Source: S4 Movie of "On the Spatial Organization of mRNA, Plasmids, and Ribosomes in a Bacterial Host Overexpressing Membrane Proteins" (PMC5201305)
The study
The authors use fluorescence microscopy of single cells of the bacterium Lactococcus lactis to follow the mRNAs of membrane and cytoplasmic proteins while these are overproduced, and to look for obstacles to membrane protein production.

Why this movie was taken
Fixed-cell labelling (FISH) gives only a static view, so mRNA was also tagged in living cells. The cells (strain LG010) overexpress mRNA for SUT1, a potato sucrose transporter that earlier work found to be poorly produced in this host. The mRNA carries 12 MS2 binding sites, which are bound by the co-expressed coat protein MS2-GFP; both are switched on with nisin. GFP signal therefore reports tagged mRNA, but unbound MS2-GFP also fluoresces. Companion movies show other mRNAs. Left panel: apparently phase contrast, cells dark; right panel: apparently GFP fluorescence of the same field, in greyscale (the caption does not name the panels). Ten frames, printed clock 0 to 36 s, so about 4 s apart. Scale bar 2 µm.

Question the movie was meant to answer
Where in living cells is the tagged SUT1 mRNA, and how does it move, if at all, over tens of seconds?

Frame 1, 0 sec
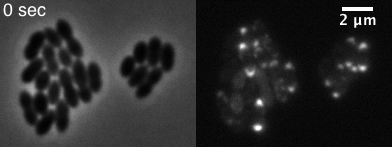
These are ovoid *Lactococcus lactis* cells, packed into two microcolonies and made to overproduce the mRNA for a plant membrane transporter. Nisin turns on both the SUT1 transcript, with its 12 MS2 hairpins, and MS2-GFP, whose dimers bind those hairpins, so one transcript can gather many GFPs. In bacteria generally, ribosomes can load onto an mRNA while it is still being made, and membrane proteins are usually inserted as they are translated. A transcript may therefore be held by its template, its ribosomes or the membrane, or kept out of the nucleoid by its size. The next 36 s test whether it stays put or roams.

At the start, much of the tagged signal is concentrated at cell ends. One cell at the bottom of the larger colony has a bright focus at each pole, as does the outermost cell of the smaller one. Near the larger colony's centre, a crescent appears to line one pole, as if material were spread beneath the curved envelope. Neighbouring cells vary widely: some show only a dim, even haze, probably largely unbound MS2-GFP, suggesting uneven expression. The brightest foci probably hold several transcripts, although aggregated MS2-GFP could look similar. One frame cannot show whether any of them move.

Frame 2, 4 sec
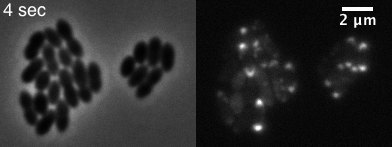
The bright tagged SUT1 mRNA stays where it was over these 4 s: the two bright foci still sit at opposite poles of the bottom cell, and the outermost cell of the smaller colony keeps both of its foci. Transcript-sized particles in other bacteria typically diffuse at a few hundredths of a µm² per second, so a free one would be expected to cover about 0.6 µm, a third of a 2 µm cell, in this time. These foci are therefore probably tethered, clustered or trapped at the pole, perhaps by the nucleoid. The crescent also keeps its curve, which fits material held under the envelope or confined between membrane and nucleoid, but does not show attachment to the membrane. Stable MS2-GFP aggregates would look just as still.

A weak particle does seem to roam. In the dim cell lying along the bottom cell's flank, a faint spot present near mid-cell at 0 s is gone, and a similar one now lies near that cell's outer pole, about 0.6 µm away. That step is what a single free transcript or small mRNA cluster would make, though two faint sightings cannot prove it is the same particle. All the signal has faded by about 4%, bright foci and haze alike, so bleaching explains it better than mRNA decay.

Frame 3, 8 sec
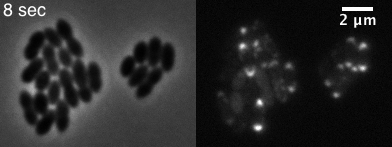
The bright tagged SUT1 mRNA is still held in place 8 s into the movie. The paired polar foci of the bottom cell, the crescent and the foci of the smaller colony keep their positions, with no shift approaching the roughly 1 µm that a freely diffusing transcript would be expected to cover by now. This strengthens the case for tethering, clustering or tight polar confinement, but does not separate them, or exclude MS2-GFP aggregates. The dimmer foci near the upper and right edges of the larger colony stay put too, so a focus need not be very bright to be immobile.

The weak signal behaves differently. In the dim cell along the bottom cell's flank, the faint spot near the outer pole is gone, and one now appears about 0.65 µm away on the side facing the bottom cell. Steps of this size, if they belong to one particle, fit a free transcript or small mRNA cluster diffusing through the whole cell. In the elongated hazy cell between the crescent and the bottom cell, a faint spot seen 4 s earlier has also vanished into even haze. Such haze is probably mostly unbound MS2-GFP, which would diffuse too fast to be caught as spots.

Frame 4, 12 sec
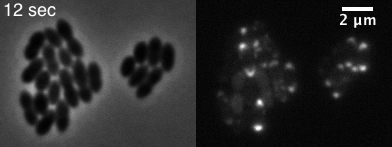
The bright tagged SUT1 mRNA shows no visible relocation over these 4 s. The bottom cell keeps one focus at each pole with no exchange between them, the crescent keeps its curve, and the foci in the smaller colony stay at the cell ends. The cells themselves do not visibly grow or shift, so the foci are still relative to the cell body. The crescent is dimmer than at the start, but so are the other foci and the haze, by roughly a tenth; a loss shared by bound and unbound MS2-GFP points to bleaching. The faint spot in the dim flank cell is again near mid-cell, close to where it was at 0 s, and a weaker one-frame spot shows in the elongated hazy cell, so a few weak particles keep moving while the bright ones do not.

Twelve seconds is short for this system. At typical bacterial translation speeds of 10 to 20 amino acids per second, one ribosome would need roughly 25 to 50 s to read a transporter of about 500 residues. A transcript anchored through nascent chains entering the membrane could therefore stay put this long, but so could clustered mRNA excluded by the nucleoid, or MS2-GFP aggregates. Stillness alone does not show that SUT1 is being translated.

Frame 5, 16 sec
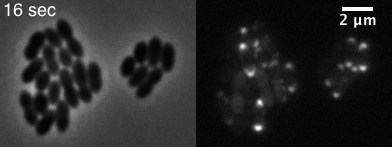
The bright tagged SUT1 mRNA again shows no resolvable relocation: the polar foci, the crescent and the dimmer foci at the colony edge all keep their positions at 16 s. The faint moving spot in the dim flank cell cannot be picked out in this frame; it may be out of focus, bleached or moving too fast to register.

How the label is divided between cells also persists. The bottom cell holds nearly all its signal in two polar foci with little between them, whereas a neighbour up and to its left glows dimly throughout and forms no clear focus. In the first cell, the foci have probably captured most of the MS2-GFP; in the second, the coat protein probably has few tagged transcripts to bind. This pattern fits binding to clustered mRNA, but MS2-GFP aggregation could also deplete the cytoplasm.

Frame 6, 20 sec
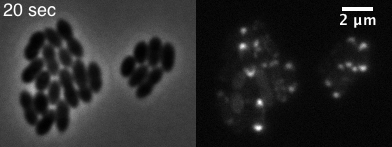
The bright tagged SUT1 mRNA again shows no visible relocation, so its foci have now stayed put for 20 s. Their centres have drifted by less than about 0.04 µm, which would mean an effective diffusion coefficient under about 0.00002 µm²/s. That is over a hundred times slower than even the slowest tagged-mRNA population tracked in *Bacillus subtilis*, about 0.003 µm²/s, which was thought to be mRNA in polysomes (PMC8637298). One translating transcript would probably wander more than this, so a large cluster, or anchoring to something fixed, is likelier. MS2-GFP aggregates remain possible.

A compact focus also lies at the far end of the cell carrying the crescent. It sits where that cell abuts a neighbour, so which of the two owns it is uncertain. The row of four foci in the smaller colony likewise falls at the abutting ends of separate cells, rather than forming one structure. The cell end is thus the common site, whichever way a cell points. That argues for a landmark within each cell, probably space left free by the nucleoid or polar membrane, but neither is labelled here.

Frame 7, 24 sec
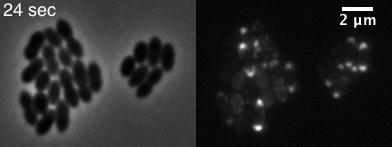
The bright tagged SUT1 mRNA remains held at the cell ends at 24 s, with no bright focus visibly relocating, splitting or merging. The crescent's two arms look slightly clearer than 4 s ago, but its curve and position are the same, so this is not evidence that mRNA is spreading along the envelope.

In the bottom cell, a faint strip of signal runs from the upper polar focus a short way along one flank, as it has since the start. It could be a little tagged mRNA or unbound MS2-GFP in the thin layer of cytoplasm between nucleoid and membrane. That would suit the nucleoid pushing material outward, though glow from a neighbouring cell could also contribute.

Dim signal comes in two kinds. Faint patches in the cells near the colony's outer side stay in place, so weak signal can be immobile too. In the dim flank cell, by contrast, a weak spot is discernible again near mid-cell after two frames without one, and a one-frame spot shows at the end of the elongated hazy cell. These cells probably hold a few small mobile mRNA particles.

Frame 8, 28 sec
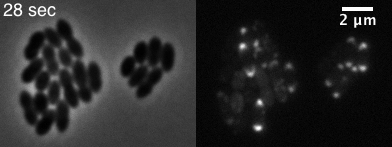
The bright tagged SUT1 mRNA remains held at the cell ends at 28 s: the bottom cell's two polar foci, the crescent and the smaller colony's foci have not visibly moved, split or merged.

The crescent opens toward the middle of its own cell, so its signal caps the pole and its arms reach a little way along the sides. A large mRNA assembly squeezed between the nucleoid and the polar membrane could take this shape, as could one attached to that membrane. By contrast, the dim cell up and to the left of the bottom cell is filled by haze with no obvious empty centre, as expected if unbound MS2-GFP is small enough to enter the nucleoid. Out-of-focus light could also fill that centre, so this comparison favours size exclusion only weakly.

The flank strip in the bottom cell is unchanged. It is brightest within about half a micrometre of the upper focus and fades toward mid-cell, so it is more likely a short tail of that polar pool than a continuous layer around the nucleoid.

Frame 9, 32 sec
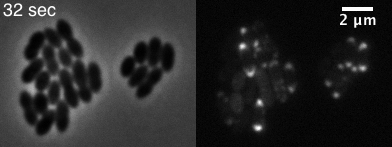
The bright tagged SUT1 mRNA is still held at the cell ends at 32 s. The bottom cell keeps its two polar foci, the crescent still caps its pole, and no bright focus has appeared, vanished or relocated. Only weak signal changes: a faint spot appears partway along the elongated hazy cell, at a place that was even haze 4 s before, probably a small mobile particle passing through focus.

This span is now close to the time one polymerase probably needs to copy a transporter gene of about 1.5 kb (roughly 30 to 40 s at typical bacterial rates). Transcripts still attached to their template could therefore remain in place this long. The SUT1 gene is probably on a plasmid, as is usual for nisin-induced expression. In *E. coli*, ColE1-type plasmids gather at the poles because the nucleoid excludes them, but they keep moving within that space and sometimes cross to the other pole (PMC3902917). Template attachment could thus explain where the foci are, but would explain their stillness only if the plasmids here are themselves clustered or held. With neither plasmid nor nucleoid labelled, this movie cannot separate these, or rule out MS2-GFP aggregates.

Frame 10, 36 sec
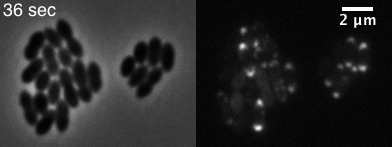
The bright tagged SUT1 mRNA ends the movie where it began: the bottom cell still has a focus at each pole, the crescent still caps its pole, and the smaller colony keeps its foci at cell ends. Net drift over 36 s stays below about 0.04 µm, so the foci's effective diffusion coefficient is probably near or under 0.00001 µm²/s. The signal has faded by almost 30% overall, in foci and haze alike, as bleaching would do. A weak spot is visible once more in the dim flank cell. If its early jumps were one particle, it moved at about 0.02 µm²/s, as expected for a free transcript. A small mobile pool therefore probably coexists with the nearly immobile polar one.

The stillness is not general to MS2-GFP. In companion movies, labelled bcaP and codY mRNA rearrange visibly between frames 2 s apart, whereas PS1Δ9 foci stay largely put. SUT1 thus behaves like PS1Δ9. Single mRNAs could still join and leave a focus while the cluster keeps its place; only photobleaching recovery or single-molecule tracking would show that. Tethering, polar confinement and MS2-GFP aggregation all remain possible; cells making MS2-GFP without tagged mRNA would test the last.

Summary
Nisin makes these *L. lactis* cells produce both SUT1 mRNA carrying MS2 hairpins and MS2-GFP, which binds those hairpins, so a transcript or cluster can gather enough GFP to stand out. At 0 s the tagged signal is already concentrated at cell ends: as paired foci in the bottom cell of the larger colony and the outermost cell of the smaller one, and as a crescent near the larger colony's centre. None of the bright foci moves, splits, merges or changes pole through 36 s. Weak signal is less still: a faint spot in the dim cell along the bottom cell's flank changes place by about 0.4 to 0.65 µm between frames from 0 to 12 s, and one-frame spots come and go in the elongated hazy cell. Foci and haze fade together, by almost 30% overall, as expected from bleaching. The cells do not visibly grow, so the foci are still relative to their own cells. The nucleoid probably leaves space at the poles for large mRNA assemblies, but tethering to template or membrane, and MS2-GFP aggregation, also fit.

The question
The bright, presumed SUT1 mRNA sits at cell poles and stays there. Frames at 0, 8, 20, 28 and 36 s show it best: the bottom cell's two foci, the crescent and the smaller colony's foci keep their positions, with net drift below about 0.04 µm. A small mobile pool probably exists too, best seen at 0, 4, 8 and 12 s in the dim flank cell, but it is near the detection limit and its sightings may not be one particle. The answer is partial. The movie does not show that all the signal is mRNA, since there is no MS2-GFP-only control here, nor what holds it. Companion movies show that the same label can move: bcaP and codY signal rearranges within seconds, while PS1Δ9 foci, like SUT1's, stay largely in place. Exchange of molecules within a still focus would be missed.

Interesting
1. One cell carries a crescent at one pole, and a compact focus lies where its other end abuts a neighbour. The crescent could be mRNA spread along the polar membrane or squeezed against it by the nucleoid. The shape is clear, the cause uncertain. Membrane and DNA stains with super-resolution imaging, before and after nucleoid compaction, would help separate these.

2. The bottom cell has foci at both poles, with the outward-facing one brighter throughout. Older poles may accumulate more material, as protein aggregates do in *E. coli* (PMC3636022) and nisin-modifying enzymes do in *L. lactis* (PMC7667030). Confidence is low, because pole age is unknown and focus height matters. Lineage tracking through several divisions, with an MS2-GFP-only control, would test it.

3. Faint spots seem to roam in cells that lack bright foci, at a rate expected of free transcripts, while neighbouring cells hold nearly all their signal in still foci. Cells with little tagged mRNA may keep it free, and clustering may set in only above some amount. Confidence is low, from few sightings in two cells, and focus, plasmid copy number or nisin response could also differ. Faster single-molecule imaging across a nisin series, with FISH against SUT1 in the same cells, would test it.

